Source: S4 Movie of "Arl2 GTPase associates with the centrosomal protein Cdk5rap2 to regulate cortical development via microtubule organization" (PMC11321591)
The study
The authors ask what the small GTPase Arl2 does in mouse cortical development, by knocking it down or overexpressing normal and mutant forms in neural progenitor cells, in culture and in the embryonic brain.

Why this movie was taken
It is part of the live imaging of cell cycle progression in cultured mouse neural progenitor cells (isolated from E14 cortex). Microtubules are labelled with the live-cell dye ViaFluor-488, shown in grey. Four labelled panels: vector control (top left), Arl2-Q70L, called the dominant-active form (top right), wild-type Arl2 (bottom left) and Arl2-T30N, called the dominant-negative form (bottom right). A white arrow stays at a fixed position in each panel; the paper does not explain it, but at the start it points to one cell. Imaged on a spinning-disk super-resolution system; the clock (hh:mm) runs from 00:00 to 08:40, about 5 min per frame. Clips may differ in length; a black panel means no more images. Scale bars 10 µm.

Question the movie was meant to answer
How do the cells in each condition go through mitosis, and how long does it take?

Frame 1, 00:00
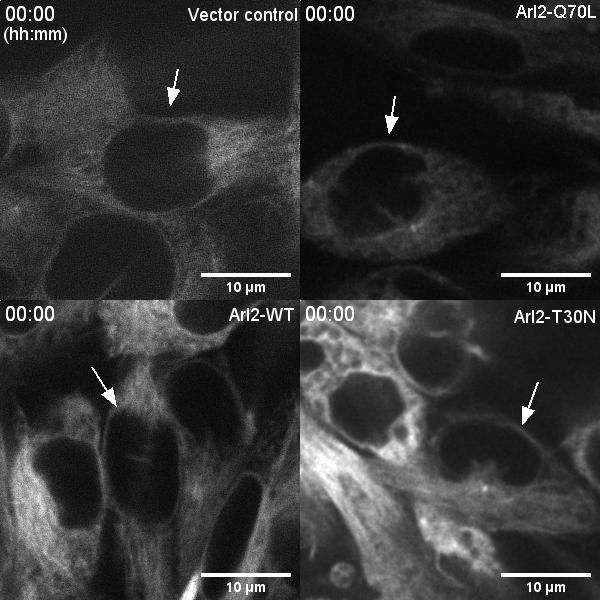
These mouse neural progenitors are all still in interphase, or at most late G2/early prophase: in each arrowed cell the nuclear envelope keeps microtubules out, so the nucleus stands as a dark void within a labelled cytoplasmic network. That array supports cell shape and transport. To divide, a progenitor must dismantle it, separate two centrosomes and rebuild the tubulin into a bipolar spindle that captures chromosomes; the spindle checkpoint delays anaphase until they are attached.

Arl2 matters because, in other systems, it works with tubulin cofactors such as TBCD to assemble and recycle αβ-tubulin dimers. The experiment therefore asks whether extra wild-type Arl2, or the Q70L or T30N form, alters spindle building and the time spent in mitosis.

No spindle has formed yet. The control and wild-type cells have fibrous arrays flanking smooth nuclei. In the Q70L and T30N cells a bright focus, probably the centrosome, sits against the nucleus, and in T30N the envelope is indented beside it, with microtubules filling the dent. Such dents can precede envelope breakdown, but also occur in interphase. The short streaks across some nuclei are probably microtubules in envelope folds. Brightness differs between panels, but one frame cannot tell microtubule density from dye uptake.

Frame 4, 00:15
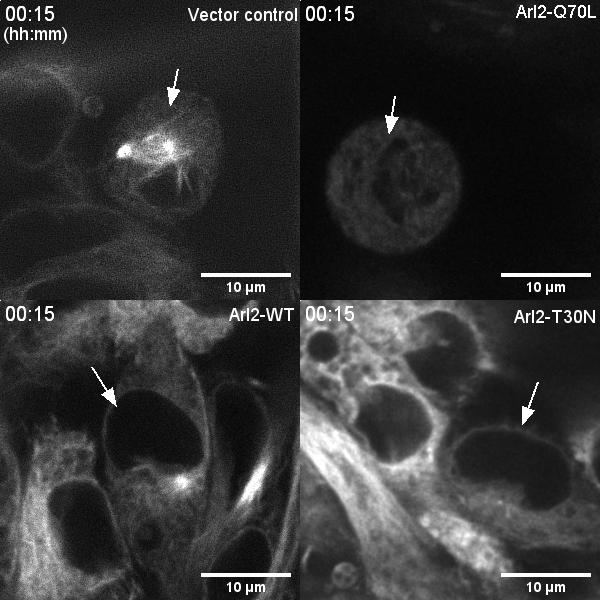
The control and Q70L progenitors have entered mitosis, while the wild-type and T30N cells still keep microtubules out of an intact nucleus. In the control, microtubules pushed an ever deeper dent into the nucleus as the cell rounded. By 00:15 two bright asters face each other with fibres between them, and bundles reach into the dark area probably occupied by chromosomes, so this is prometaphase. In other cells, dynein on the envelope pulls it along astral microtubules and helps tear it, which could explain the dent.

Q70L moved earlier: bright bundles lay within the nuclear area by 00:05, then faded as the cell rounded. It now shows diffuse signal around an irregular dark zone, probably chromosomes, with no poles. The spindle may lie out of plane or be poorly assembled; one slice cannot decide.

The wild-type cell looks like prophase: paired foci, probably centrosomes, appeared beside a dent at 00:10 and a brighter aster followed. T30N's dent persists without progression, so it did not herald immediate breakdown.

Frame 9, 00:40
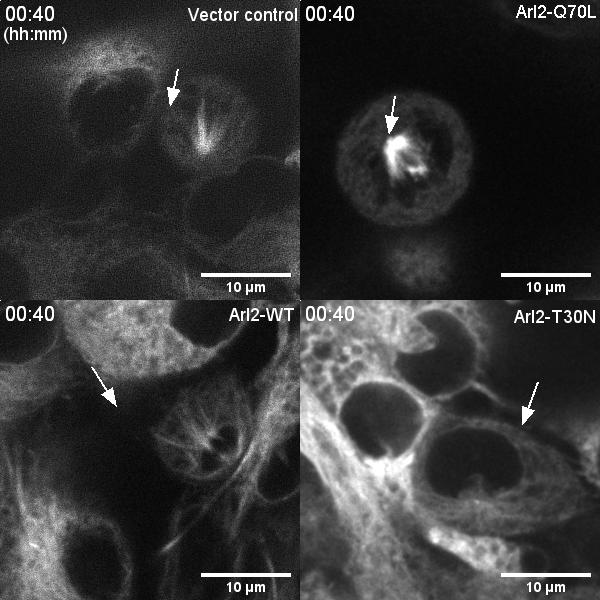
The wild-type progenitor has crossed into mitosis, making three of the four arrowed cells mitotic. Its envelope broke down within one five-minute step: by 00:20 it had rounded and a dense microtubule fan filled the former nuclear area. By 00:35 long fibres spread from one pole near the cortex, and now a smaller profile holds a radial array around dark gaps, probably chromatin. That could be anaphase or exit, or an oblique cut through a tilted spindle; no furrow or sister is visible.

Q70L does build a spindle. It had bundles within its nuclear area at 00:05 and 00:10, lacked them only at 00:15, and shows them again from 00:20, so the missing poles were probably a spindle turned or lifted out of the slice rather than a stage without one. From 00:25 the fibres thicken into a compact, roughly two-ended array. The control still shows a spindle fan without visible anaphase. Both spindles fade and return, probably as they turn through focus.

T30N keeps its dented nucleus and interphase array, so it has not yet entered mitosis; its duration cannot be compared.

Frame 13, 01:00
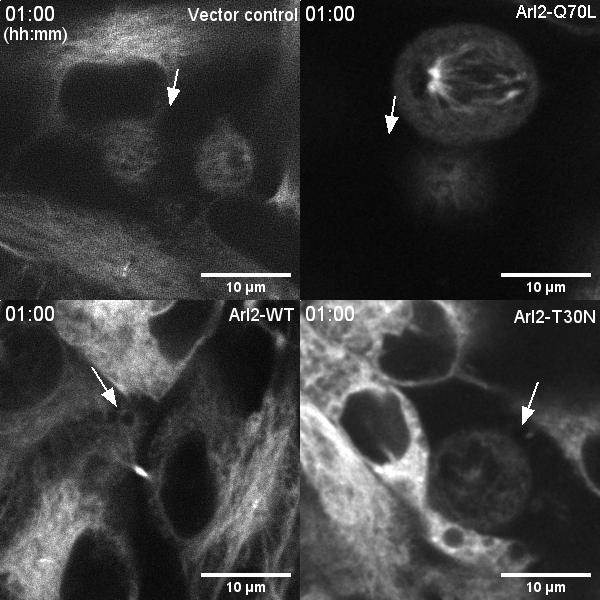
Two progenitors have now completed division. The wild-type cell rebuilt its interphase state first: by 00:45 a bright microtubule bundle, the compacting central spindle or midbody, joined two daughters, and one already excluded microtubules from a nucleus. The bundle then shortened to a dense bar as the daughters spread, so the 00:40 profile was probably anaphase or telophase. Envelope breakdown to midbody took about 25 min. The control spindle gave way to an elongated profile at 00:55 and two small round bodies at 01:00, probably its daughters, roughly 45 min after prometaphase.

Q70L is still undivided about an hour after its nucleus was invaded. Its spindle has lengthened to about 10 µm within a slightly oval cell, probably early anaphase, though unlabelled chromosomes leave this open.

T30N entered mitosis with two asters. At 00:45 a star of microtubules brightened beneath its dent and a second, smaller one on the opposite side of the nucleus, about 8 µm away, so its duplicated centrosomes had probably separated normally. By 00:50 the nucleus was lost, the cell had rounded, and only a weak fan of fibres remained near the second aster. By 01:00 there are faint fibres and one weak central patch. In other cells free tubulin becomes diluted when the envelope opens, which destabilises remaining interphase microtubules [PMC5778756]; a cell short of usable tubulin might then fail to sustain its asters. Loss of focus may contribute.

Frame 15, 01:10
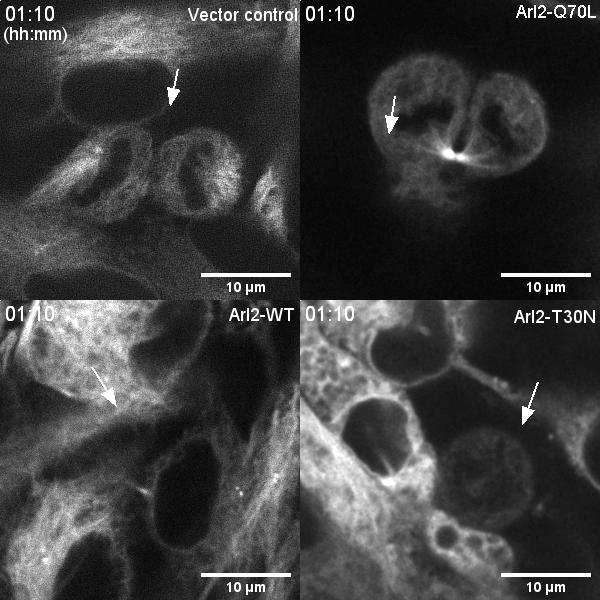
The Q70L progenitor divides, so this form can still support a working spindle and cytokinesis. Its long spindle at 01:00 was probably already in anaphase, because by 01:05 a furrow has gathered the fibres between two daughters into a bright central bundle. By 01:10 the bundle is a compact midbody near one edge of the cell contact, so the furrow has closed mainly from one side in this slice. Elongated voids in the daughters are probably chromatin or reforming nuclei. Mitosis took roughly an hour against about 50 min in control, a difference too small to interpret from single cells.

A midbody at 01:05 confirms that the control bodies are sisters; they then enlarge and rebuild microtubules on the outer sides of their nuclei. The wild-type bridge thins without visibly being cut.

T30N stays round and faint, and neither of its two prophase asters has reappeared about 20 min after envelope loss. Spindle assembly is probably failing at the step after centrosome separation, perhaps from too little usable tubulin. A spindle outside the slice remains possible at this stage, since a control progenitor in the companion knockdown recording also looks round, dim and without poles for about 15 min before a normal anaphase.

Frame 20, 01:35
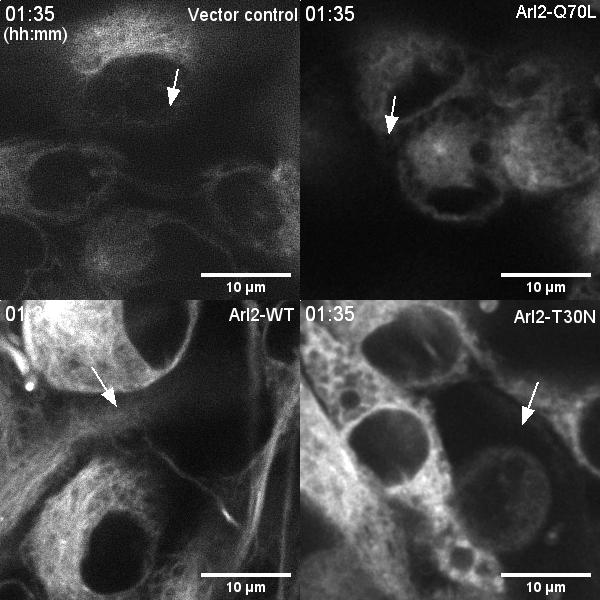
The divided progenitors are returning to interphase, while the T30N cell remains held early in mitosis. The control sisters move apart as their narrow, lobed nuclei swell and round up, with microtubules kept outside. This fits chromatin decompaction and nuclear import behind a resealed envelope.

The wild-type sisters are still joined about 50 min after the midbody formed. Their bridge has stretched from a short bar to a thread roughly 14 µm long, probably pulled by the migrating daughters. Its densest bundle lies near one end, and no cut is visible, so abscission lags well behind furrowing.

The Q70L midbody has left the slice, and the daughters reform their arrays. The cell with a central aster beside them is a neighbour: it was already a blurred profile under the mitotic cell before furrowing and sharpened from 01:10-01:15 as the focus shifted.

T30N still shows only patchy, weak signal and no poles 45 min after envelope loss, whereas Q70L lacked visible spindle fibres in only one image. Bright interphase neighbours argue against general dye failure, and the two asters seen before envelope loss argue against a failure to separate centrosomes. Impaired microtubule growth or spindle assembly, with the checkpoint probably active, is therefore the better reading.

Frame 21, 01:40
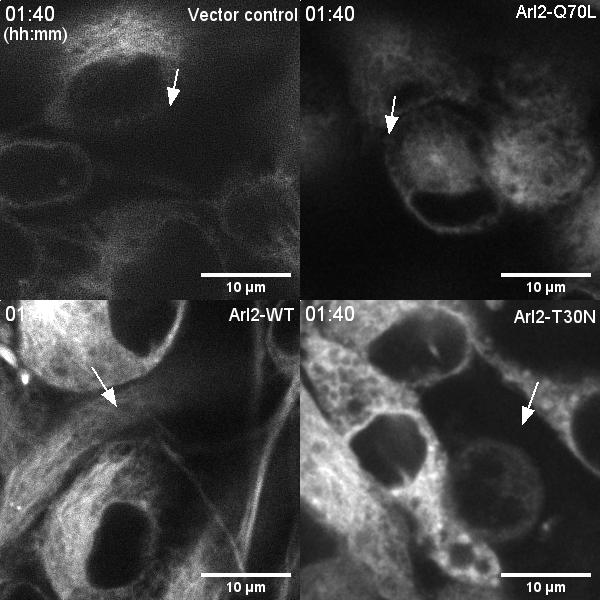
The wild-type sisters remain linked, with their intercellular bridge now a thinner, straighter thread of about 18 µm that runs out to a neighbouring fibre bundle, where its far end is hard to define. A cut bridge would be expected to recoil or go slack, so this probably means it is intact and under tension from the spreading daughters. The dense bundle at its far end is no longer visible. Microtubule disassembly before abscission could explain that, but so could drift out of the slice.

T30N is still round, faint and without poles about 50 min after envelope loss, while neighbouring interphase arrays stay bright. It shows neither spindle recovery nor exit, consistent with a continuing checkpoint arrest.

In Q70L, the aster in the adjacent cell sits against a dark, crescent-shaped nucleus, so it is an interphase centrosomal array rather than a spindle. This cell was present before the division, so it is a neighbour and not a daughter. The control sisters keep microtubule-free nuclei, with no new cell-cycle step visible.

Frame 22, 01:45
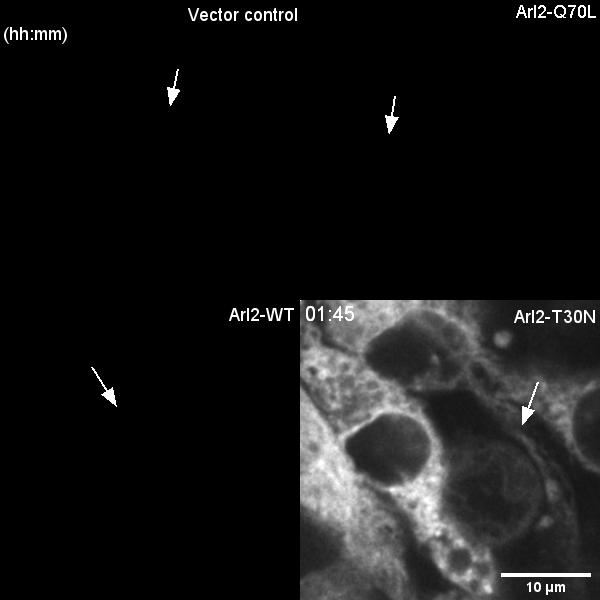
The T30N progenitor is still in early mitosis about 55 min after losing its nuclear envelope. Over roughly that time the control and Q70L cells went all the way to a midbody, and the wild-type cell did so in about half of it. The T30N cell remains round, with thin, curved fibres now faintly visible inside it but no paired poles or dense spindle. Some microtubules therefore probably do polymerise without being gathered into a bipolar array, which would leave kinetochores unattached and keep the checkpoint on. The cell's profile also looks slightly larger, and a thin, beaded process, probably a neighbour's, appears along its flank, so a small focus change could have exposed these fibres rather than new growth. Nearby interphase cells keep dense arrays around their nuclei.

The other three clips have ended, with no cut seen in the wild-type bridge, so abscission there cannot be timed. From here only T30N can be followed.

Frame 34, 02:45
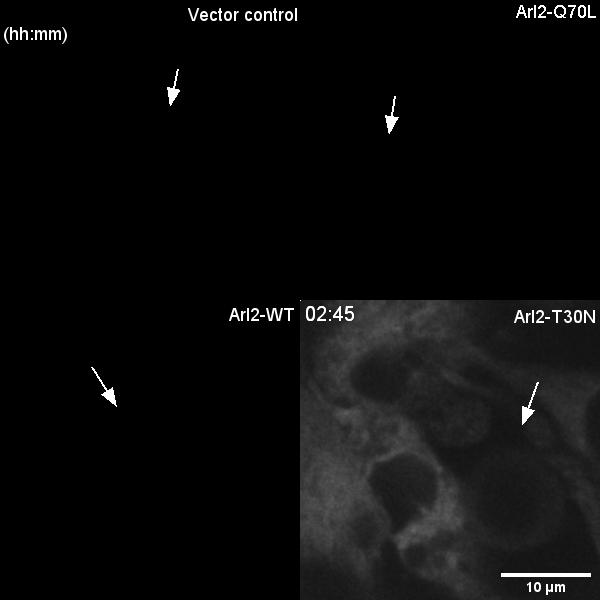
The T30N progenitor is still rounded and undivided nearly two hours after losing its nuclear envelope, roughly twice as long as the control or Q70L cell needed to reach a midbody. Its curved fibres never gather into poles. Instead, from about 02:05 the weak signal settles into a rim around a dark centre some 8 µm wide. Chromosomes clustered there without a spindle, with tubulin left in the surrounding cytoplasm, would fit a continuing checkpoint arrest driven by unattached kinetochores. Slippage into a reformed nucleus is an alternative, but the centre's edge is diffuse and the cell has not respread.

A neighbour keeps its microtubules outside an intact nucleus, whose outline becomes scalloped by 02:35, with short bundles in the folds. Microtubule forces probably deform it, but this alone does not show mitotic entry.

At 02:45 the whole field dims and blurs, so that is not microtubule loss. The round bodies newly visible above the arrested cell cannot be called daughters, since no furrow or midbody preceded them.

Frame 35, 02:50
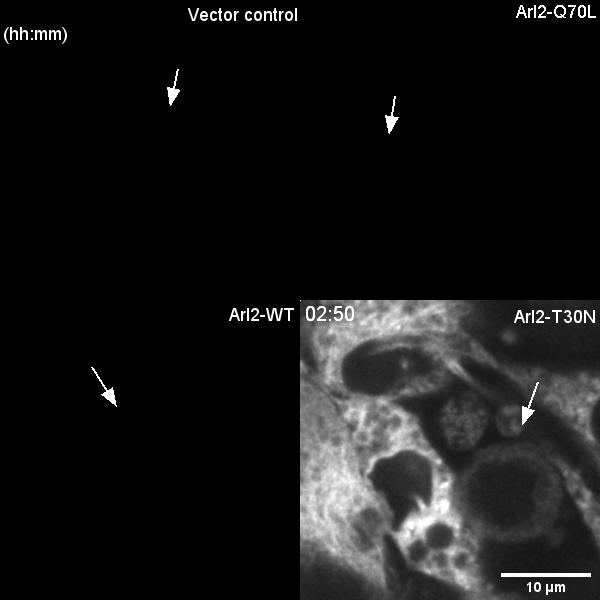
The T30N progenitor is still arrested about two hours after envelope loss, round and about 12 µm across, with no furrow or poles. Its weak signal forms a nearly fibre-free rim around a dark centre. This suggests that much of its tubulin is unpolymerised or in sparse microtubules, with the chromosomes probably clustered in the centre. A slipped, reformed nucleus remains possible without a DNA marker, since part of the centre's edge now looks sharper.

Signal returns across the whole field within five minutes, confirming that the 02:45 dimming was a focus loss.

The interphase neighbours keep dense arrays. In one, bundles push into the lower fold of the scalloped nucleus, but the envelope still excludes microtubules, so it has not entered mitosis. Round voids up to about 3 µm across in its cytoplasm are probably vacuoles, though micronuclei would also exclude microtubules. The same cell already held many such voids in the first frame, so they did not arise from the filming. The two granular bodies above the arrested cell, about 5 and 3 µm across, show neither nucleus nor spindle, so they are probably blebs, fragments or sections through cell tips.

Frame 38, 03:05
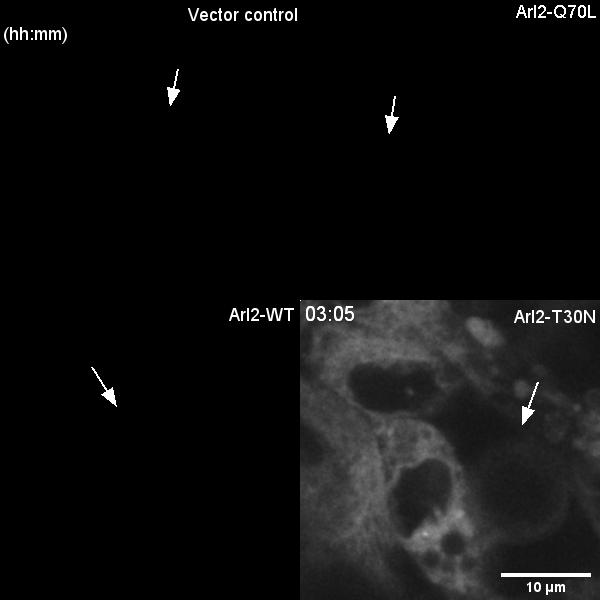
The T30N progenitor remains arrested, now about 2 h 15 min after losing its nuclear envelope, with no poles, furrow or respreading. Through 03:00 it keeps its round outline and faint rim around a dark centre, so its tubulin has still not been gathered into a spindle. A cell this persistent is probably held by the checkpoint, although a slipped, reformed nucleus cannot be excluded without a DNA marker. At 03:05 the rim almost disappears, but the neighbours dim and blur too, so this is probably focus loss rather than further depolymerisation.

The neighbours stay in interphase. In one, microtubule bundles occupy the same nuclear fold for 15 minutes without breaching the envelope, which makes the fold a stable deformation rather than a step toward breakdown. Its round voids also persist, so they are lasting compartments, though still unidentified.

The larger granular body is gone from the slice by 02:55 while the smaller one shifts away, which fits mobile fragments or cell tips rather than daughters.

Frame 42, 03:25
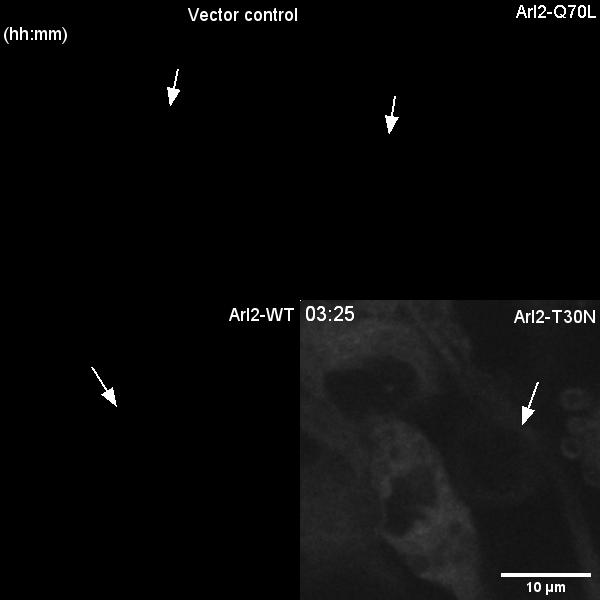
The T30N progenitor is still rounded and undivided at 03:20, about 2 h 30 min after losing its nuclear envelope, so it has neither built a spindle nor respread. In that sharply focused view, neighbouring fibres are crisp, yet its own signal is a smooth, thick shell without fibres or poles. This strengthens the case that most of its tubulin is unpolymerised or in very sparse microtubules. The dark centre is only about 4 µm wide, against roughly 7–8 µm before. Chromosomes may have clustered more tightly, but a slice nearer the cell's edge would look the same.

One interphase neighbour's nucleus is more deeply folded by 03:10, with bundles projecting into it, and angular by 03:20. My "stable deformation" was therefore too firm, although microtubules remain largely excluded and envelope breakdown is not evident. Another neighbour's process, packed with parallel microtubules, runs along the arrested cell. The blank 03:15 and dim 03:25 images affect every cell, so they do not report depolymerisation.

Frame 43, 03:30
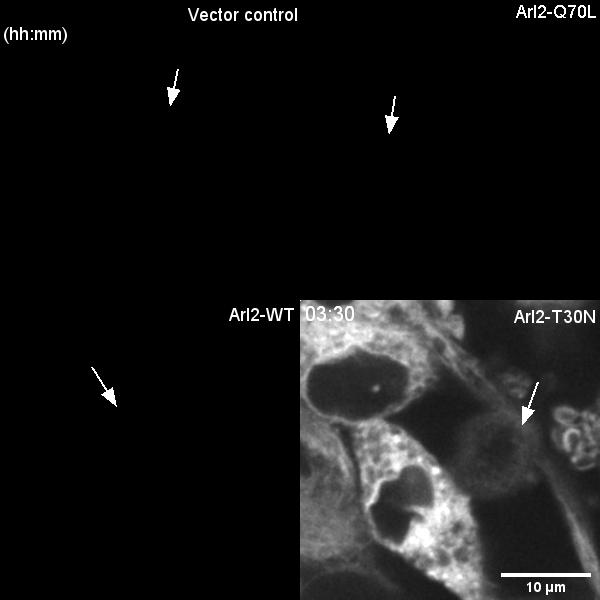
The T30N progenitor is still rounded and undivided about 2 h 40 min after envelope loss. As focus returns, it shows the same faint, fibre-free shell around a diffuse dark centre, with no poles, furrow or respreading. The continued lack of organised microtubules beside brightly labelled interphase neighbours fits a failure to build a spindle and a sustained checkpoint arrest, though slippage still cannot be excluded without a DNA marker.

The folded neighbour remains in interphase. A wedge of labelled cytoplasm cuts into its nucleus and nearly separates two lobes, but the envelope still keeps most signal out. Its cytoplasm remains foamy, with many round voids, as it has been since the first frame. Such numbers favour vacuoles over micronuclei. Because the foam was there from the start, it reflects a condition that preceded filming, perhaps from the culture or the transfection, rather than damage from prolonged imaging; whether the deepening nuclear fold is related is unknown. The bright dot inside the other neighbour's nucleus is probably an envelope fold seen end-on. The ring-filled bodies beside the arrested cell resemble vacuolated fragments or blebs rather than daughters.

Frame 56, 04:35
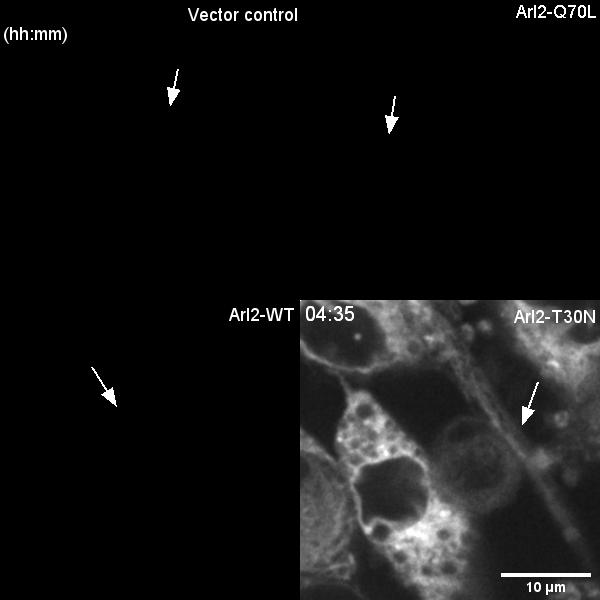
The T30N progenitor remains round and undivided about 3 h 45 min after envelope loss, still without poles, a furrow or respreading. At 03:50-04:00 its faint shell sharply encloses a smooth, dark centre about 6 µm wide. Clustered chromosomes could exclude tubulin this way, but so clean an edge also fits a reformed nucleus, so slippage without cytokinesis deserves more weight than I gave it. The centre blurs by 04:15 and only partly returns at 04:35, beside a new crescent-shaped void, probably because the cell shifts through the slice. Continued failure to rebuild a microtubule array fits a tubulin-assembly defect, though a failing cell could look similar.

The folded neighbour never enters mitosis: its cytoplasmic wedge withdraws by about 04:00, leaving one rounded nucleus. The near-separation of lobes was therefore reversible deformation. Its cytoplasm stays foamy with round voids, and its upper end narrows to a thin strand as it parts from the cell above, probably retraction under stress.

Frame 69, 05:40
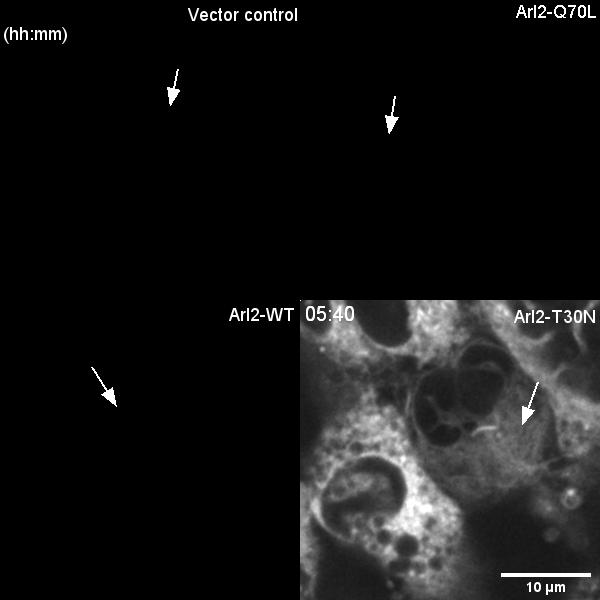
The T30N progenitor appears to leave mitosis without dividing. It is still round and faint at 04:55, about 4 h after envelope loss, but by 05:10 it has a larger, mottled profile. By 05:20 it has flattened, and a fine fibrous network surrounds a lobed nucleus. By 05:40 several rounded lobes, together about 11 µm across, are separated by thin labelled septa. No furrow, midbody or sister appears, so this is probably mitotic slippage: cyclin B falls despite an unsatisfied checkpoint, and envelopes reseal around scattered chromosomes. The cell would then probably be tetraploid, though DNA is unlabelled and a concurrent focus change could bring in an overlying cell.

The network shows that this cell can still polymerise tubulin, so its defect is probably most limiting for spindle assembly. The smooth dark centre at 04:00 was more likely clustered chromosomes than the reformed nucleus I favoured.

The vacuolated neighbour stays in interphase, but labelled cytoplasm again invaginates deeply into its nucleus.

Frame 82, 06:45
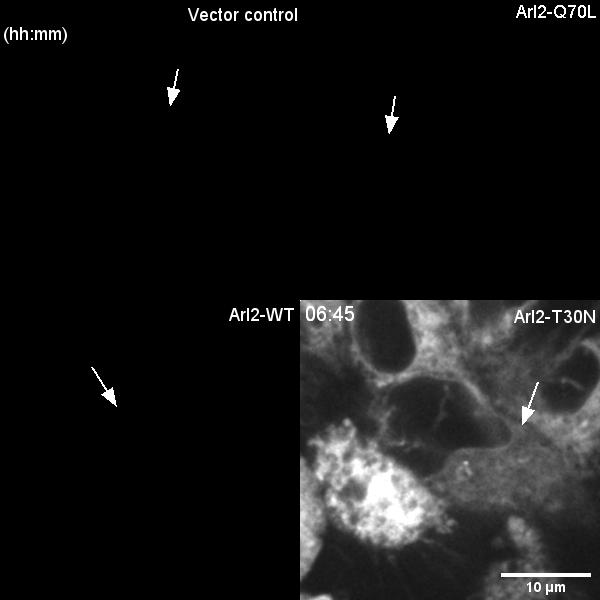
The T30N progenitor settles into an interphase-like state with one large, multilobed nuclear compartment and still no furrow or midbody. This supports mitotic slippage and weakens the overlying-cell alternative, because the same nucleus and flattened cytoplasm persist for an hour. By 05:50 the clustered lobes flatten into an angular nucleus, which is about 14 µm long at 06:45. The labelled septa form a branched partition by 05:50-06:10, then fewer and thinner strands. Nuclear import probably swells the lobes and squeezes out cytoplasm trapped between their envelopes; fusion of lobes is possible but not resolved. A short bright bundle beside the nucleus fades after 06:00, leaving a fine, weak meshwork. At 06:40-06:45 two or three close bright foci stand in it beside the nucleus, possibly centrosomes kept together after the failed division, but no strong aster surrounds them, so the array recovers only partly.

The vacuolated neighbour's nuclear invagination disappears at 06:10 and returns by 06:25. Its nucleus is still clear at 06:40; within the next five minutes the cell contracts into a bright, ragged foamy mass with no visible nucleus or spindle. This is probably collapse or death rather than mitotic rounding, although a simultaneous focus shift may hide its nucleus.

